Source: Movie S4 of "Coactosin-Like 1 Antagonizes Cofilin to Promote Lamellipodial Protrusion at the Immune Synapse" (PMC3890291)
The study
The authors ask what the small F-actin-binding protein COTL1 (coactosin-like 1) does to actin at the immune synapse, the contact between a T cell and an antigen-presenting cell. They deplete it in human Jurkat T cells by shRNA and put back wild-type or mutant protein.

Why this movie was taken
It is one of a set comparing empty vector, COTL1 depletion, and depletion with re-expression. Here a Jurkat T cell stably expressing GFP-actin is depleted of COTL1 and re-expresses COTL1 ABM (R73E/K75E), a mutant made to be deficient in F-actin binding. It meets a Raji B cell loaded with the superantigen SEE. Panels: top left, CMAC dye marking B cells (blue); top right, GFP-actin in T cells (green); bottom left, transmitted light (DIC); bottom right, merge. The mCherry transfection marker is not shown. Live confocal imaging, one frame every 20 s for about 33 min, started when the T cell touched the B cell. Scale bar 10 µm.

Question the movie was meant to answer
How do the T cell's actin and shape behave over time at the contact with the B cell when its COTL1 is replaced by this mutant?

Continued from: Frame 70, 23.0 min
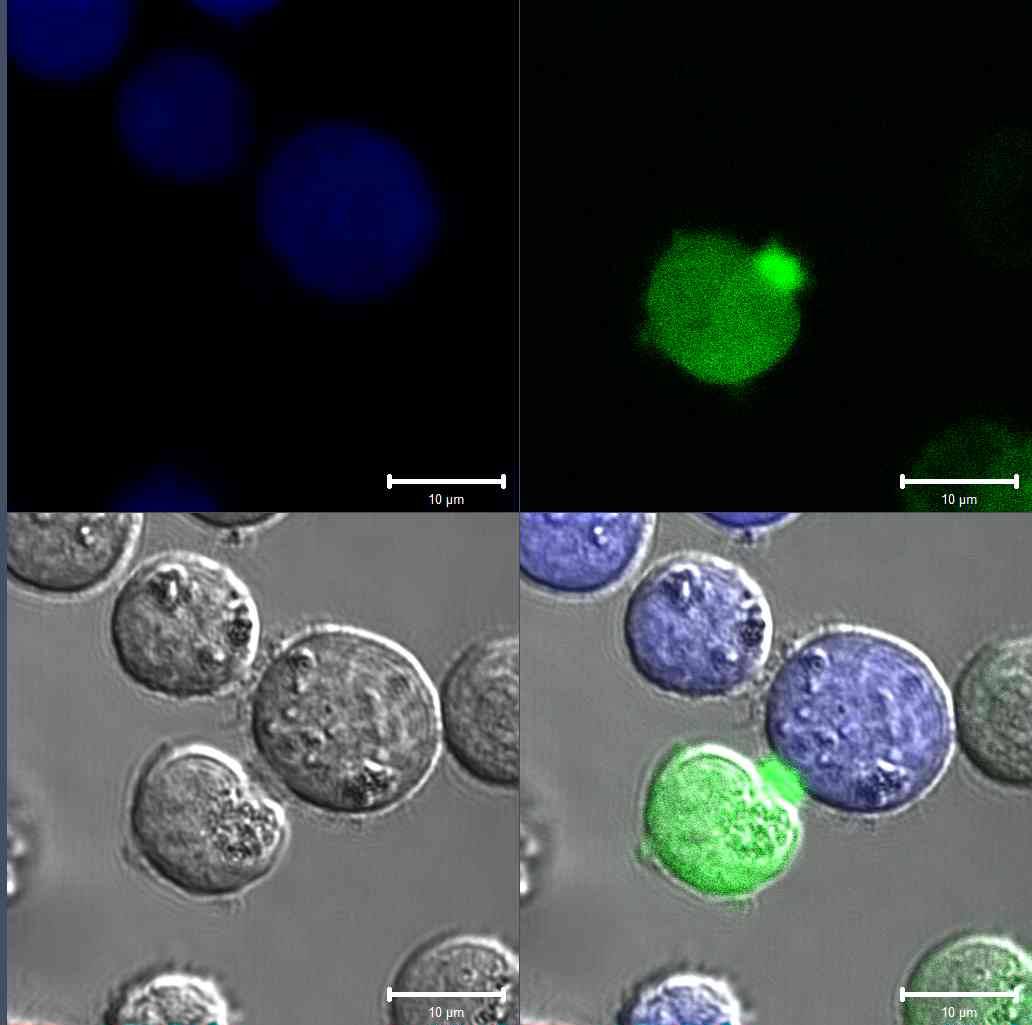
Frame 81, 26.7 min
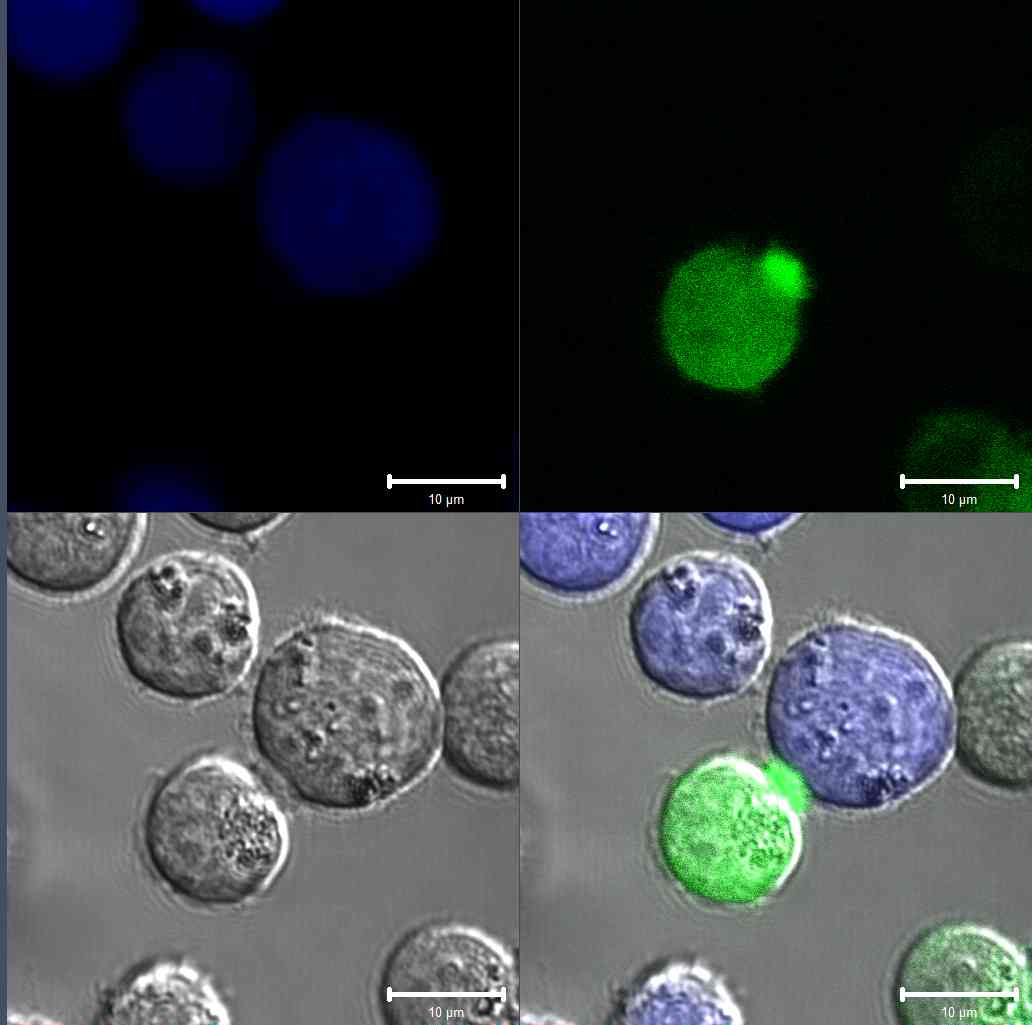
The T cell is smoothing and rounding its body while holding the same actin plug against the B cell, so the two parts now behave almost independently. The shoulder corner and the rear projection noted at 23 min are both gone by about 24.3 min, so neither grew into a lasting protrusion; a small point at the far side persists to 26 min and then flattens. From about 25 min the body's concave edge behind the plug straightens and then bulges outward, leaving the GFP-actin as a cap on a nearly spherical cell. Cortical tension, probably from myosin, would do this if the plug no longer indents or restrains the body. The body's profile also narrows slightly, though a small focus shift could contribute.

GFP-actin in the plug stays bright, and the contact neither lengthens nor detaches. Sustained actin enrichment and adhesion therefore still do not bring spreading. The vesicles remain on the contact-facing side, outside the plug, so the dense network probably still excludes them.

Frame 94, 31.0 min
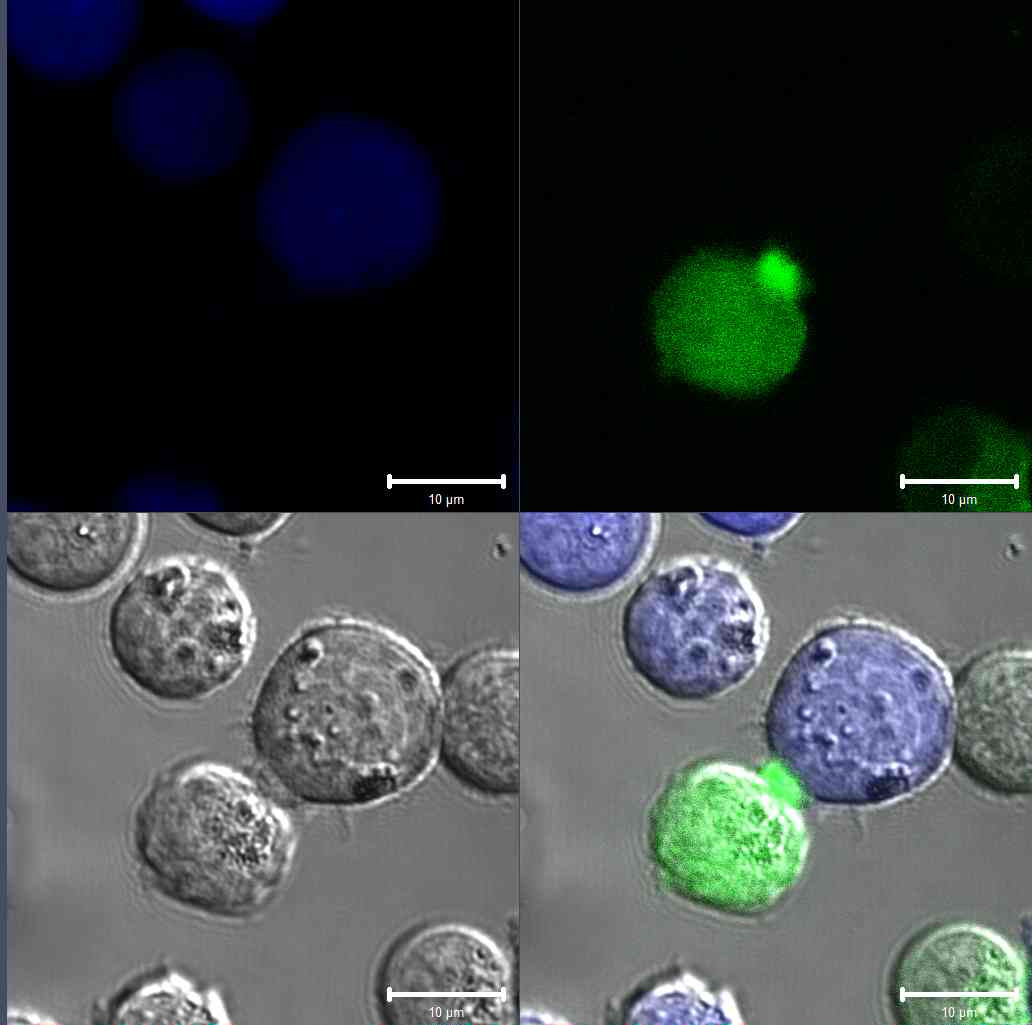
The T cell is remodelling its body cortex again while the actin plug on the B cell hardly changes. The near-spherical shape at 26.7 min was temporary: by 27.3 to 28.7 min the edge behind the plug is indented again and the body turns angular. It then broadens, and by 31 min has a rough, wrinkled outline with a small projection at the rear. Local changes in cortical tension, with weak protrusion, probably drive this, although a shift of focus toward the cell surface could add to the broader, coarser look. The renewed indentation weakens my earlier suggestion that the plug had stopped restraining the body. The body also draws back a further 0.5 µm or so from the B cell, leaving the plug as the bridge between them.

GFP-actin in the plug stays bright and about the same size, so assembly and loss still appear balanced, or turnover is slow. The margin is not wholly idle: a faint GFP-actin wisp appears in the notch beside the plug at about 28.7 to 29.7 min, but it is gone soon after. Neither it nor the body's widening lengthens the contact, and no lamellipodium forms. The vesicles look less tightly clustered but remain behind the plug. Half an hour after touch, this mutant-expressing cell combines lasting actin enrichment and adhesion with little spreading; the cause cannot be read from this cell alone.

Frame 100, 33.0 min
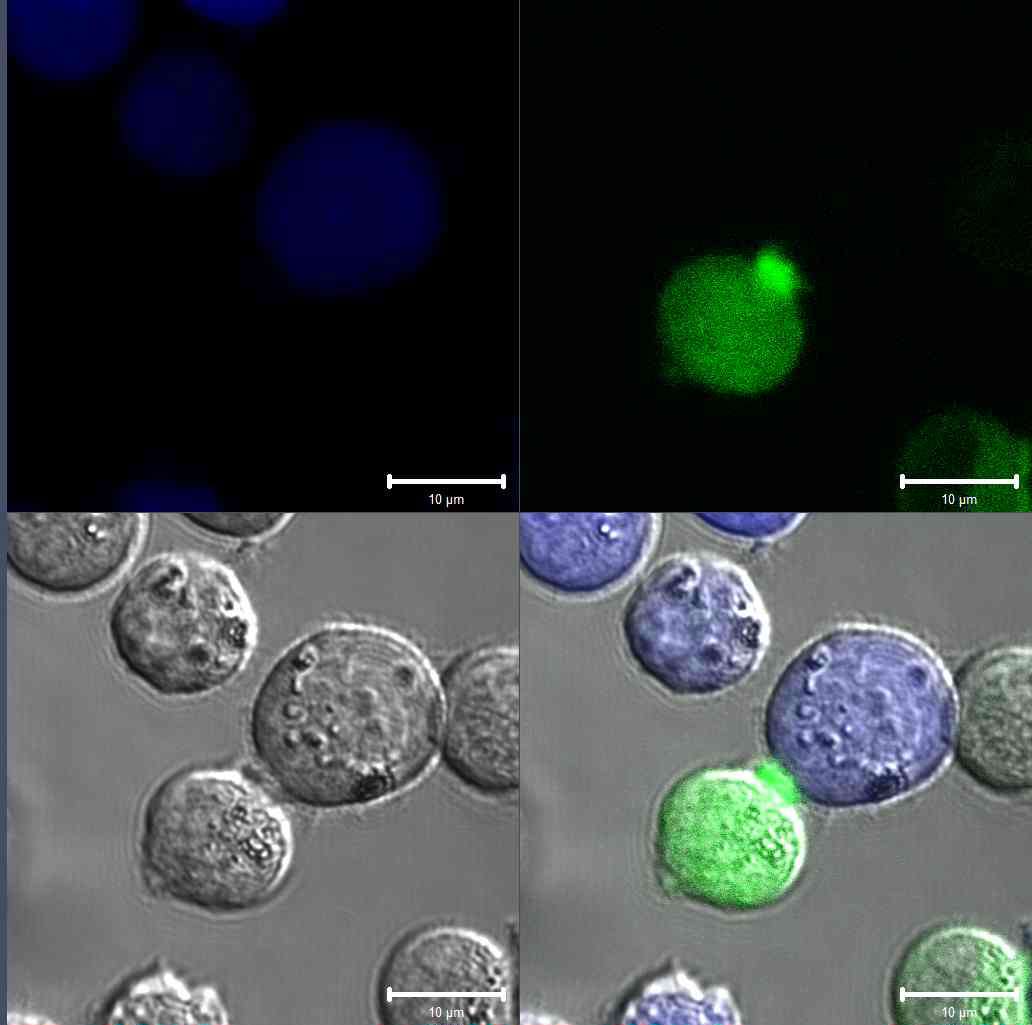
The T cell is rounding up once more, and at the end of the recording it still holds its actin plug against the B cell without having spread. The wrinkled outline of 31 min smooths by about 32 min and the body narrows slightly, so the broadening was as temporary as the earlier angular phases. Cortical tension, probably from myosin, would draw the body in, though a focus change could contribute. A small rear projection with weak GFP-actin persists, a minor protrusion or bleb away from the synapse.

GFP-actin in the plug stays bright and at nearly the same size, about 4 µm along the B cell, and the contact neither lengthens nor detaches. Vesicles remain on the contact-facing side but outside the plug.

Over 33 min, then, this cell assembled and retained synaptic actin as a compact plug, with no lasting lamellipodium and a contact that ended narrower than in its first minutes. The defect is thus in keeping a wide, actin-supported margin rather than in enriching actin. That fits a need for COTL1–F-actin binding in turning assembly into sustained spreading, but one cell in one plane cannot establish it.

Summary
SEE links B cell MHC class II to the T cell receptor. In T cells generally, this signal activates Arp2/3, whose branched actin spreads the cell over its partner. COTL1 binds filaments and, in some systems, stabilizes them (PMC11260685). Here the T cell carries mainly the R73E/K75E form.

At 0 min GFP-actin was nearly even. By 2 min the T cell had pulled onto the B cell, built a wedge of actin at one contact edge and widened its contact to about 9 µm, its maximum; its vesicles shifted toward the contact. The wedge became a band by 4 to 5 min and filled most of the contact by 7.3 min, while the contact narrowed. With a spike at 8 to 8.3 min the band briefly reached 6 µm. After the spike withdrew, the band shortened to 4 µm by about 19 min and deepened from 2 to 3.5 µm, becoming a plug. The body drew back, the cell centres separating by nearly 2 µm between 2 and 31 min. From 18.7 to 33 min the plug stayed bright and attached while the body repeatedly rounded, became angular and smoothed, probably through cortical tension. Assembly either balanced loss or turned over slowly. No lasting lamellipodium formed.

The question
This T cell enriched actin at the contact and kept it there for at least 25 minutes, but did not hold a wide contact: it flattened early, then retracted from about 9 to 6 µm. The frames from 2 to 7.3 min show accumulation on a narrowing face; those at 14.3, 18.7 and 33 min show a compact plug on a rounded body. In the companion movies, the vector and wild-type-rescue cells carry actin-rich margins 12 to 18 µm across in the early part of the recording, and the rescue stays about 12 µm or wider throughout, whereas the depleted cell's band shrinks from nearly 10 to 6 µm. The mutant cell thus resembles depletion, not rescue. The vector cell's contact also contracts late, to roughly 6 to 7 µm, so the clearest difference is the missing early spread. The movie answers clearly for this cell's behaviour in one plane, but only partly for the mutant's effect. The contrast fits a need for COTL1 binding to F-actin, but there is one cell per condition, and residual endogenous COTL1, mutant expression level, cell size and cell-to-cell variation remain possible influences.

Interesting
1. The actin plug stands out from the body and from about 19 min keeps its form while the body changes shape. Contractile cortex may be mechanically separate from an adherent actin network. The shape is clear; the mechanism is a guess. Photobleaching recovery of GFP-actin would measure turnover, and myosin inhibition would test contraction.

2. Vesicles polarize within the first few minutes but then never dock: they stay outside the plug and end farther from the B cell as the plug deepens and the body withdraws. In other T cell synapses, actin clears from the centre where vesicles are delivered (PMC7890359, PMC4448150); no clearing is seen here, so a dense network may block docking. I am moderately sure of the exclusion, less of its cause. Labelled centrosomes and lytic or recycling vesicles, imaged in three dimensions, would test it, as would mild actin depolymerization.

3. From about 23 min a dimly GFP-positive cell, probably another T cell, flattens against the B cell's opposite side, and this contact broadens to the end without obvious actin enrichment. It may respond weakly, be at an early stage, or express too little GFP-actin to show enrichment. I have low confidence in any of these. Longer imaging with calcium and mCherry readouts would separate them.

